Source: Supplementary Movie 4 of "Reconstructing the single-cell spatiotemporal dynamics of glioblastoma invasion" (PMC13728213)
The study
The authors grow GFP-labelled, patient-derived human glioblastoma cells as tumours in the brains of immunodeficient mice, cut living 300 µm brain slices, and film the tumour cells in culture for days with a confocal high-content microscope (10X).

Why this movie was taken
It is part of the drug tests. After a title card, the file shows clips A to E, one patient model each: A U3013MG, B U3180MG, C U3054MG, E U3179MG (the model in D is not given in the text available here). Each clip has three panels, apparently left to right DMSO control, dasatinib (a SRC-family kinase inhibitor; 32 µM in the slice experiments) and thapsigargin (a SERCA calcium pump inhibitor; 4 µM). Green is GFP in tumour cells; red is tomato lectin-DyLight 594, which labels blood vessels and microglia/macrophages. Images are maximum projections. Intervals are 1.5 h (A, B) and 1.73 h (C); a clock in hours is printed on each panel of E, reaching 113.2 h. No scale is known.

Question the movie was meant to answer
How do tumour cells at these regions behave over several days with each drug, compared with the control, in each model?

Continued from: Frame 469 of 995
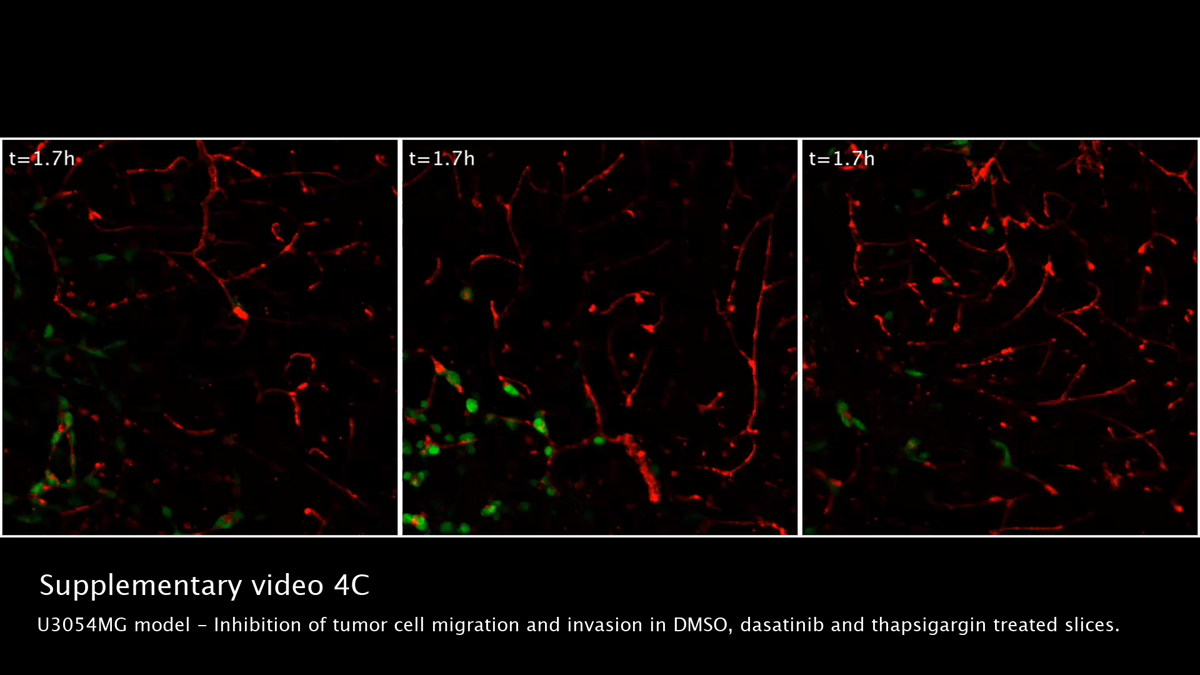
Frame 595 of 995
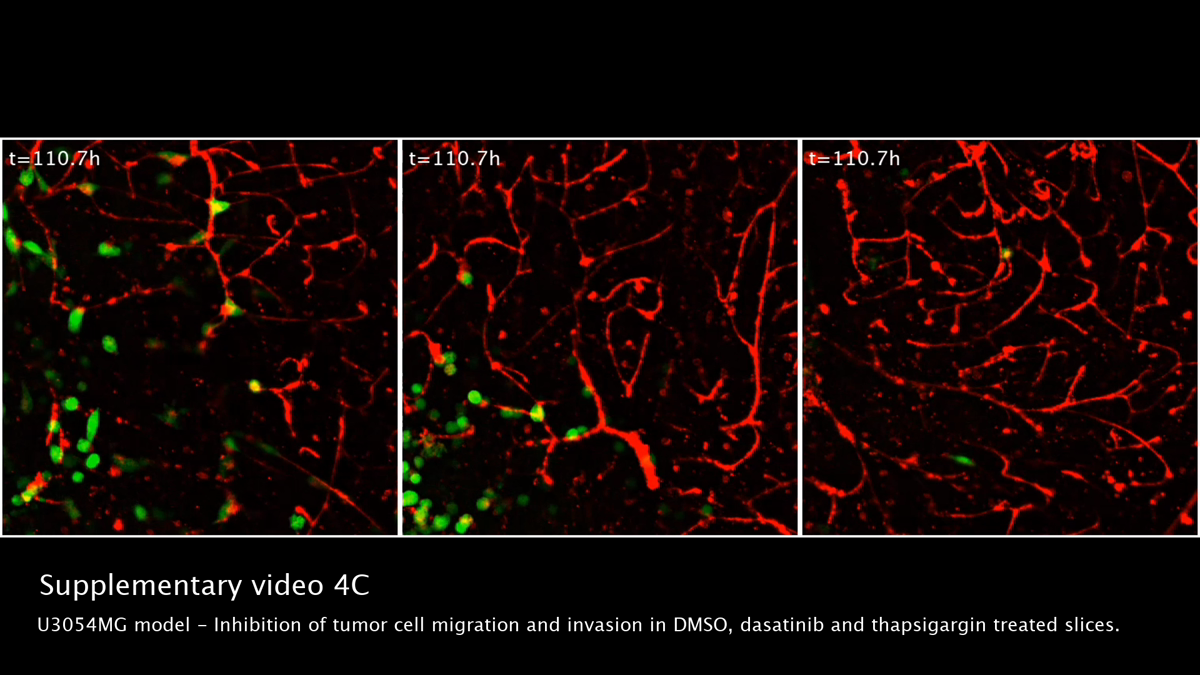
In DMSO, U3054MG cells switch between rounded and spread shapes as they invade. Spindle-shaped cells brighten and gather around the capillary loop by 38.1 h, then mostly become rounded by 57.1 h as the loop breaks up. Rounding does not end their movement: at about 67 h an elongated cell leaves a small rounded cluster along a side branch, reaches the distant vessel fork by 74.4 h, climbs the main vessel by 81.3 h, then stays and points a process into the tissue by 96.9 h. This supports vessels as tracks. From about 78 h several cells around the former loop also spread, taking spiky or elongated shapes most clearly at 91.7-95.2 h. GFP dims there at the next time point, so part of the later drop in cell number is probably a change of depth or brightness, though departure or death may add to it.

In dasatinib, the corner cells stay rounded and largely in place, with a few held along the capillary toward the thick vessel. DMSO cells also round, but some spread again; here hardly any do, and none advances clearly.

In thapsigargin, cells first lengthen along an oblique vessel, most clearly at 38.1 h. Several then round between 55 and 68 h, shrink or dim where they lie and disappear by 103.8 h, and elongated cells vanish one at a time, one between 107.3 and 109.0 h. Loss in place fits delayed ER-stress death better than departure. The capillary bed persists, arguing against general tissue collapse.

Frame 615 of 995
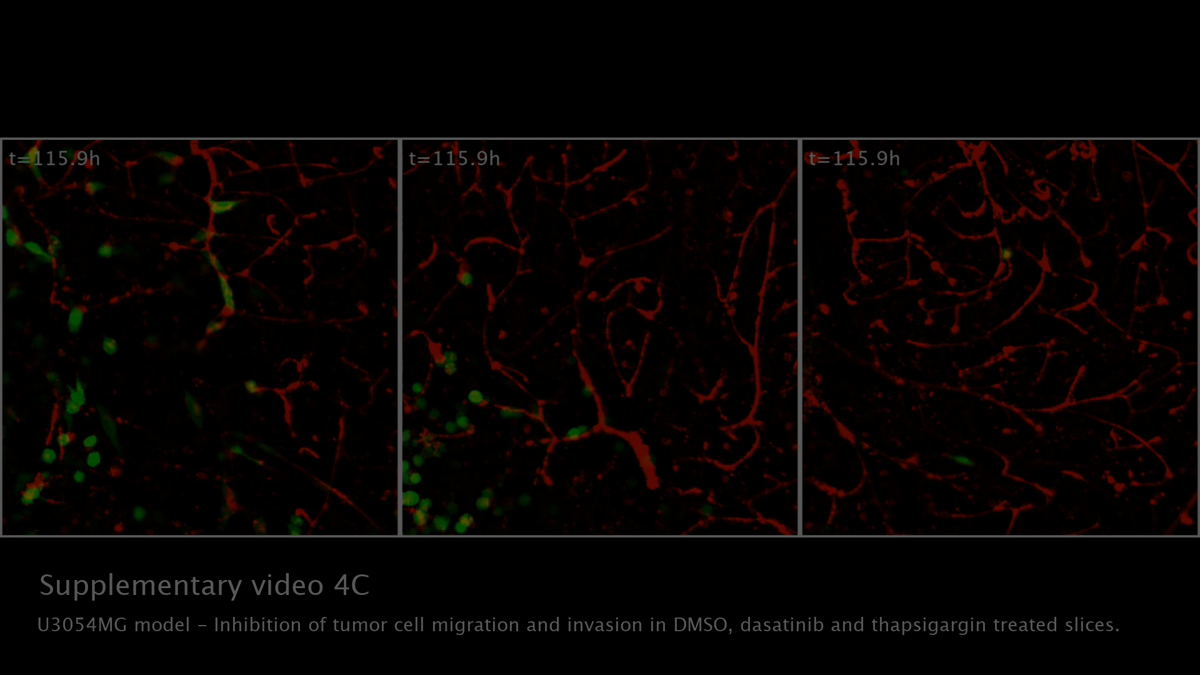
In DMSO, U3054MG cells keep remodelling to the end of the clip, so many of the rounded cells seen earlier were probably not dying. Where the main distant vessel ends in a bulb, a compact cell at 110.7 h stretches back along the vessel by 112.5 h and sheathes a longer stretch by 115.9 h, as expected if the vessel wall gives its adhesions a track. Farther up, the cell that climbed the vessel rounds against it, then points a process into the surrounding tissue again. Near the former loop, one cell becomes spiky while dim spindle-shaped cells sharpen in open tissue, supporting use of both routes. Most neighbours stay round, so some may still be failing.

In dasatinib, the corner cells remain round and in place. One cell on the capillary toward the thick vessel flattens along it without clear advance, so shape change is not abolished. In thapsigargin, the few remaining cells barely change, consistent with stalled survivors, though GFP cannot prove viability. The final dimming is a fade.

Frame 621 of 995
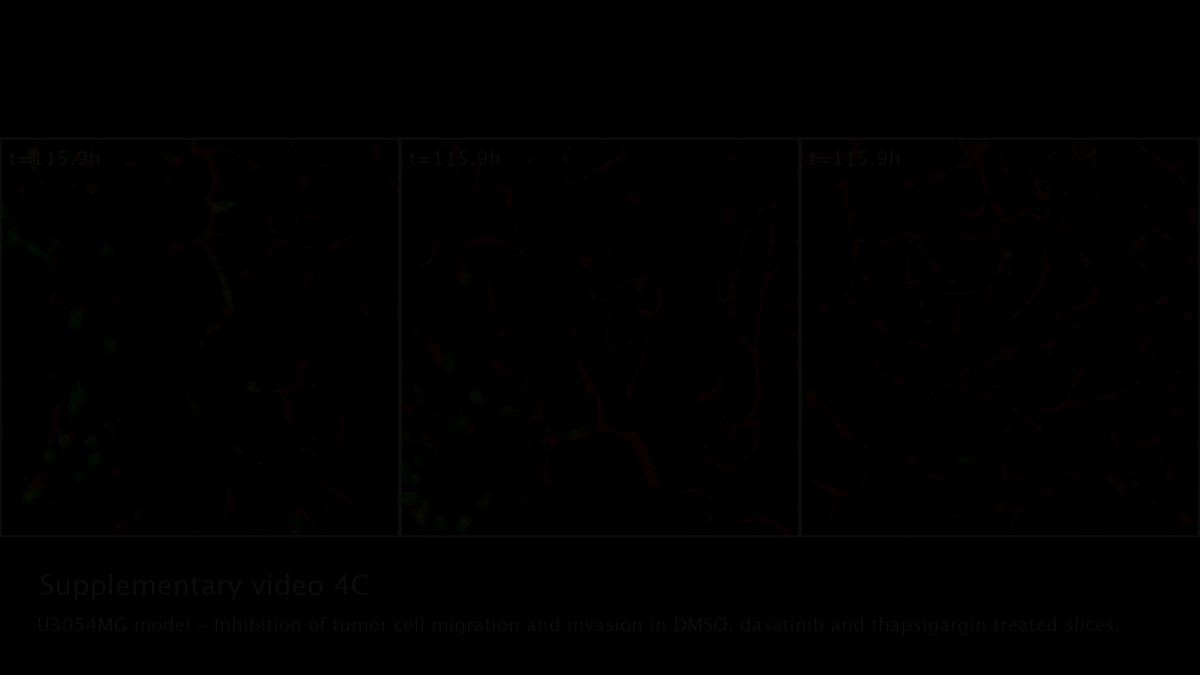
The U3054MG slices do not change here: the clock stays at 115.9 h while the clip fades out, and every cell and vessel keeps its place, so the dimming says nothing about GFP loss or death.

The held endpoint leaves the three slices in distinct states. In DMSO, tumour cells still sheathe the vessel near its fork and others lie spindle-shaped in open tissue. In dasatinib, the rounded cells remain in their corner, with only a few along the capillary to the thick vessel. In thapsigargin, a well-labelled capillary bed holds almost no tumour cells; one is short and elongated, and another is a compact body on a capillary carrying both signals. That body could be a tumour cell gripping the vessel, a dying cell binding lectin, or a macrophage that has engulfed GFP-positive debris. The earlier rounding and loss of cells in place point to death, but so few cells in one slice remain weak evidence for a general killing effect.

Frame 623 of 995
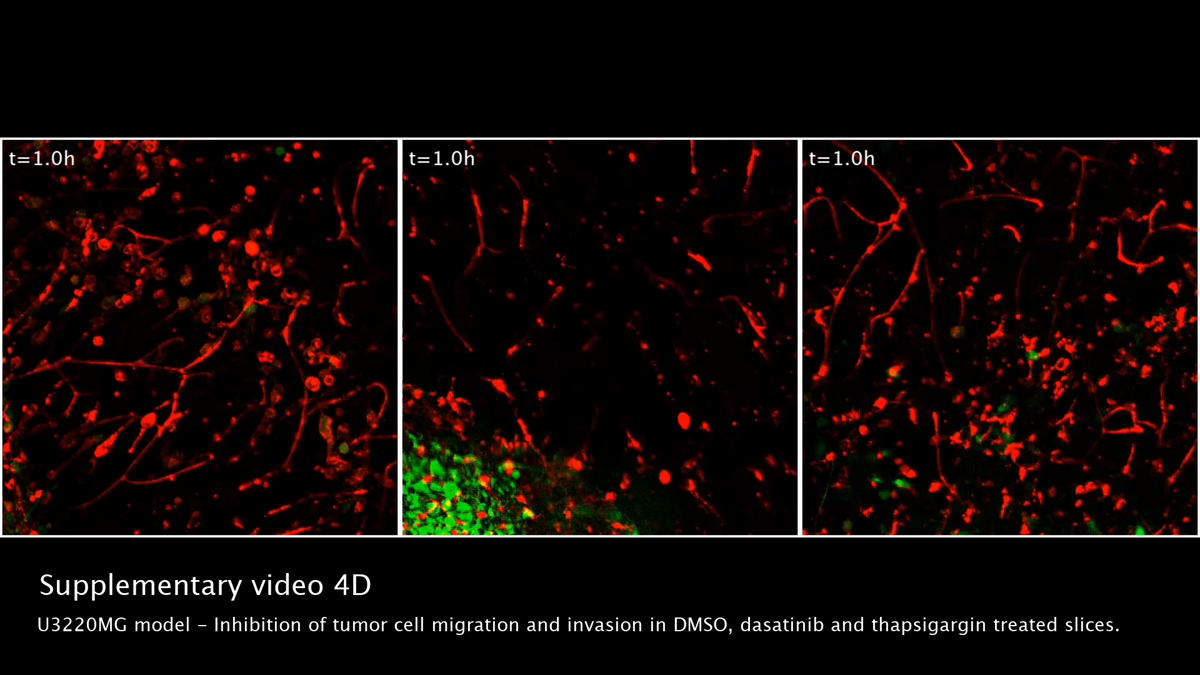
In U3220MG, the tumour borders a heavily macrophage-like environment, and the three slices start at very different tumour densities. This 1.0 h view is a baseline from new slices, so it shows no movement or drug response.

In DMSO, a few dim GFP-positive cells, mostly rounded, lie among long, branching capillaries, and one sits against a branch. Many neighbouring round bodies carry lectin as a rim around a darker interior, as expected of whole cells labelled at their surface, so vessel debris cannot explain them all. Most are probably macrophages/microglia. A few also contain faint GFP, so they could be lectin-binding tumour cells or macrophages that engulfed tumour material.

In dasatinib, a dense tumour mass packs one corner behind a fairly sharp border, with lectin-positive cells at its rim and within it, and only sparse vessel pieces ahead. In thapsigargin, scattered GFP-positive cells mix with clustered lectin-positive bodies beside better-preserved capillaries. The useful test is whether the dasatinib mass sheds cells across its border.

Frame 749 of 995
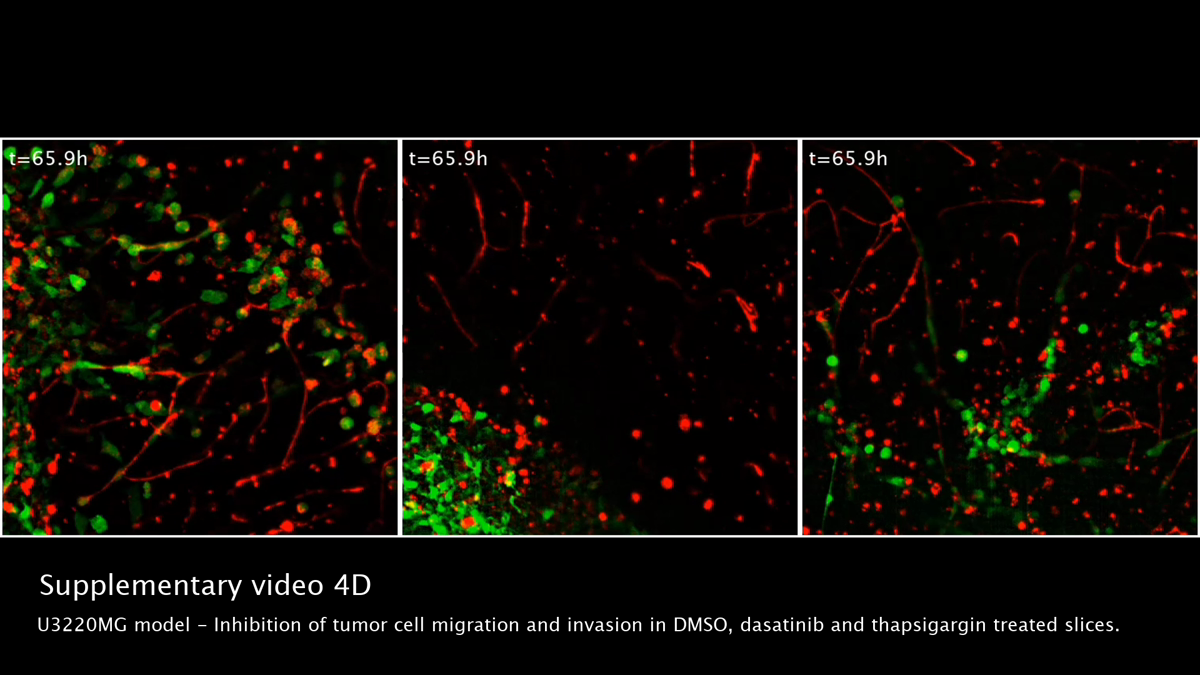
In DMSO, U3220MG builds an invading population on and between vessels. GFP-positive cells increase gradually from about 10 h and roughly double in number by 20.6 h. By 34.0 h they already sheathe the capillary branch leading to the fork, and by 65.9 h broad and spindle-shaped cells crowd one flank and spread through open tissue. Entry, division and rising GFP could all contribute. The coated capillary loses lectin as endothelium decays or is displaced. Many rounded cells now carry both signals, so I probably assigned too many of the early lectin-rimmed bodies to macrophages; some may be tumour cells, or macrophages that took up GFP.

In dasatinib, the tumour mass loosens into cells with fine processes but sheds almost none across its border, despite sparse vessels ahead. Blocked adhesion turnover fits, although this dense edge is a different setting from DMSO.

In thapsigargin, cells gradually form long strands along vessel paths, reaching toward the upper fork, while several round up brightly. Calcium-store disruption therefore has not prevented vessel-guided spread here, though some rounded cells may be stressed.

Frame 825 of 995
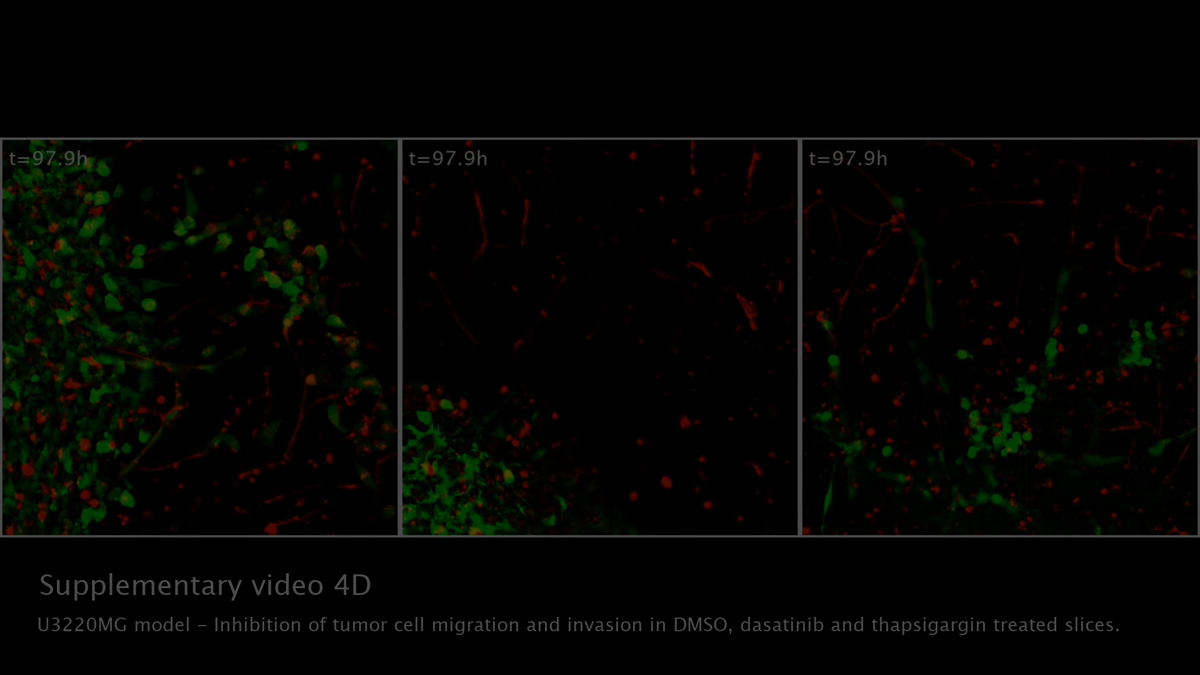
In DMSO, U3220MG shifts from scattered invasion to a broad, dense front. GFP-positive cells thicken along the flank and move inward, most obviously after 85.5 h, and by 97.9 h they crowd around the capillary leading to the fork. Division, entry from outside the view and rising GFP probably all contribute. Ahead of the front, elongated cells line the upper capillary and one stretches past the fork, so vessel-guided scouts and massed advance coexist. Near the other vessel, many rounded double-labelled cells gain GFP while their lectin weakens, making a tumour identity likelier for some of them, though cell exchange is possible. The capillary at the fork also bends, perhaps pushed or pulled by the growing population.

In dasatinib, tumour cells knit into a tighter meshwork but still barely cross their border, so restraint lasts to the end. In thapsigargin, strands largely hold position while rounded cells form a compact cluster: early vessel-guided spread has stalled, perhaps through accumulating ER stress, but death is unproven. The final dimming is a fade.

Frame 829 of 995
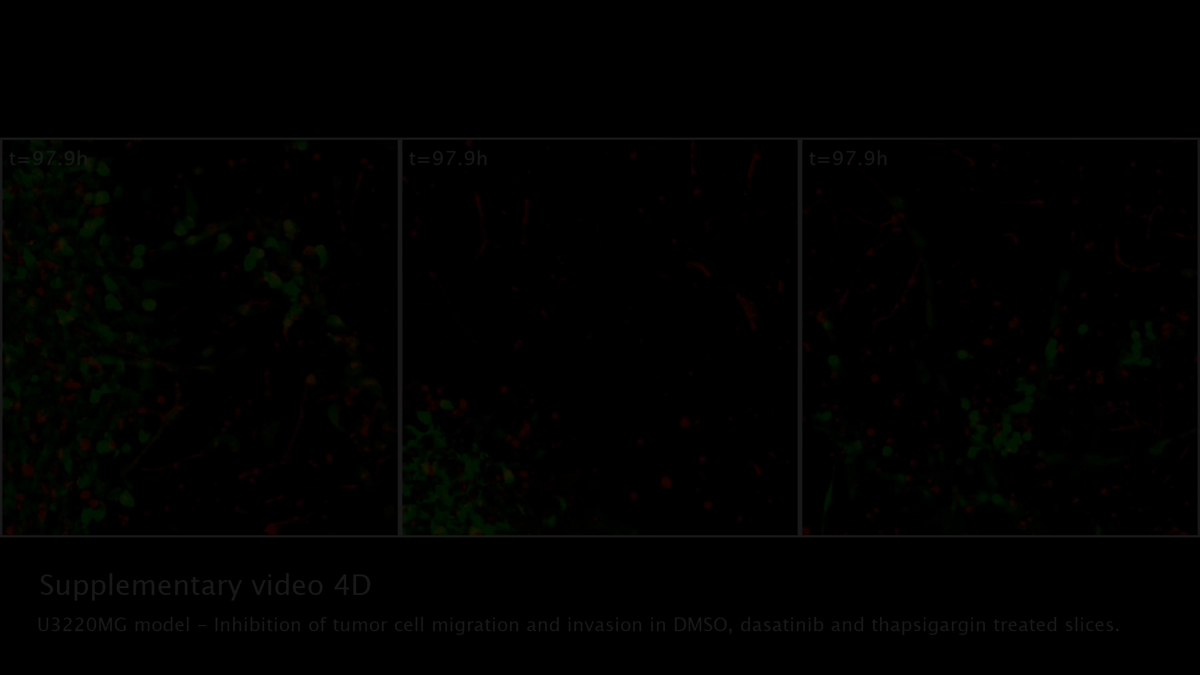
The U3220MG slices do not change here: the clock stays at 97.9 h while the clip fades out, and every cell and vessel keeps its place, so the dimming says nothing about GFP loss or death.

The held endpoint shows what each population became. In DMSO, tumour cells pack one flank with lectin-positive bodies scattered through them, while individual cells lie well ahead, some along capillaries and others in open tissue. In dasatinib, the meshwork stays in its corner, with only a few dim cells just past its border. In thapsigargin, smooth, elongated strands coexist with clusters of rounded cells, so cells in one slice ended in different states, perhaps because vessel-attached cells keep their shape better under ER stress.

Because the dasatinib slice began with a dense mass and DMSO with scattered cells, the contrast supports restrained invasion but cannot measure its size.

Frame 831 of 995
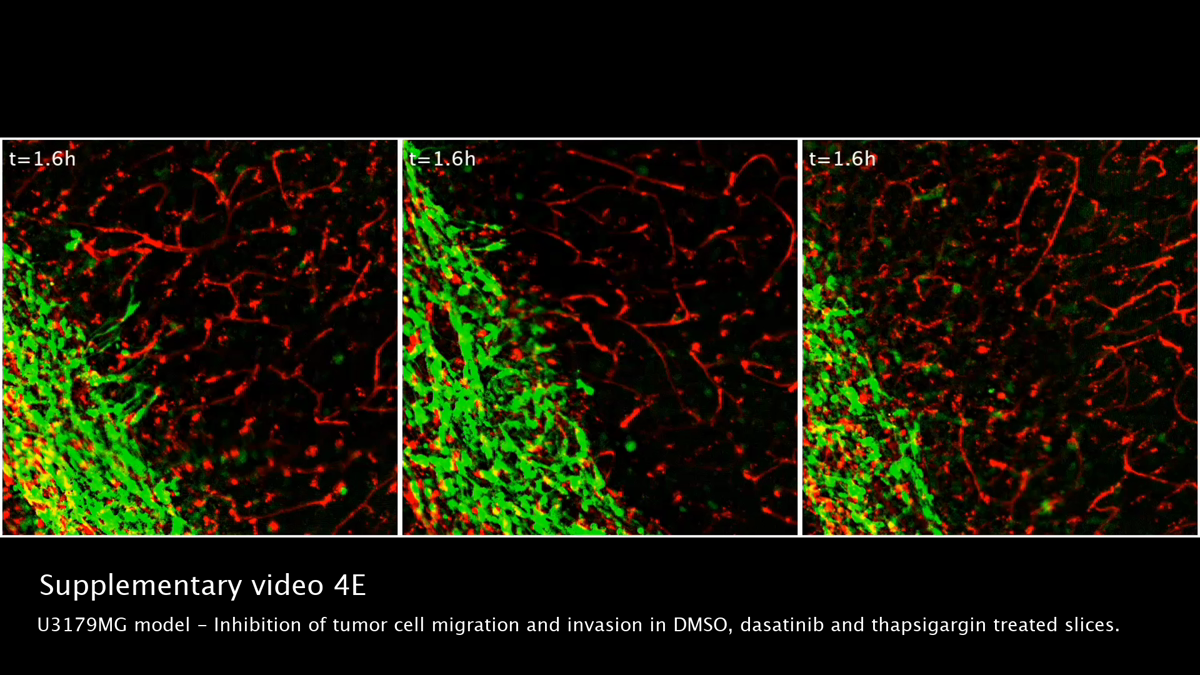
U3179MG starts as a dense tumour with a clear invasive border in all three slices, giving a better-matched comparison than U3220MG. This is a 1.6 h baseline from new slices, so it shows no movement or drug response.

In DMSO, packed cells lie lengthwise along the border, perhaps following a fibre tract or aligned by crowding. A few break that order, sending long, fanned processes outward into tissue where capillaries still branch, as leader cells might. In dasatinib, the mass is similarly dense, and a small tuft of elongated cells also points outward, so protrusions were present at or soon after the start of filming. In thapsigargin, the GFP-positive mass is smaller and more mixed with lectin-positive bodies, which also pepper the tissue ahead; most are probably macrophages/microglia, with vessel fragments possible.

The test is whether these outward-pointing cells pull their bodies forward and the mass follows, or whether they stall or retract.

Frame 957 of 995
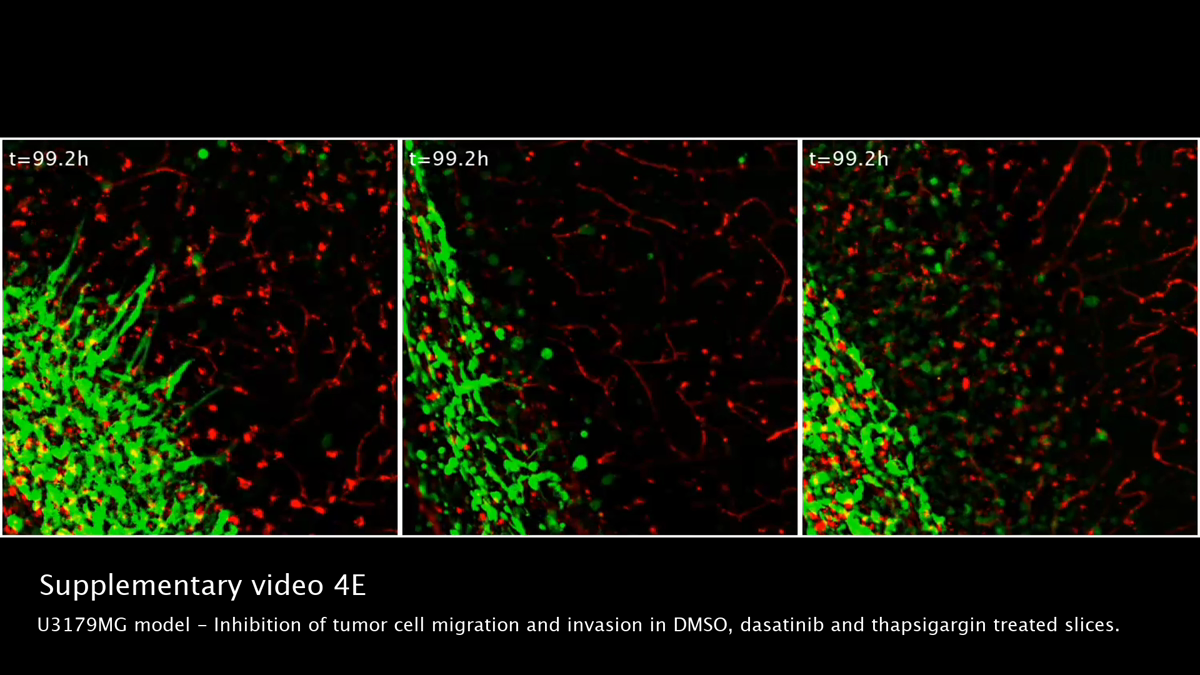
In DMSO, U3179MG invades as a cohesive front led by long protrusions: by 34.1 h one cell reaches far beyond the border, though its process thins and dims after about 51 h, and by 83.7 h a fan of thick, tapering processes points outward. The packed mass advances only modestly beneath them, most clearly along its lower flank, so reaching outward outpaces cell-body movement, probably because bodies stay crowded or attached to neighbours. Most spikes cross open tissue rather than visible capillaries, which are breaking up.

In dasatinib, the outward tuft shortens by 4.7 h and is gone by about 8 h as its cells round, consistent with weakened SRC-dependent adhesion. The whole tissue then deforms: the tumour border bulges outward while the capillaries ahead are drawn toward it until 31.0 h, and within one interval, by 32.6 h, both spring partly back. Cells could not invade and retreat together this fast, so this is probably strain in the slice being released, and the bulge should not be read as invasion. Afterwards the mass is a looser network; its GFP-covered area has halved by 49.6 h, partly from this recoil and partly through death, retraction or depth. One branched cell extends from the border by 66.7 h, so protrusion is not abolished, but no fan forms.

In thapsigargin, the dense border barely moves and its cells stay compact. Dim, rounded GFP-positive bodies increase ahead of it, especially late; they could be dispersing or dying tumour cells, macrophages containing GFP, or autofluorescent debris.

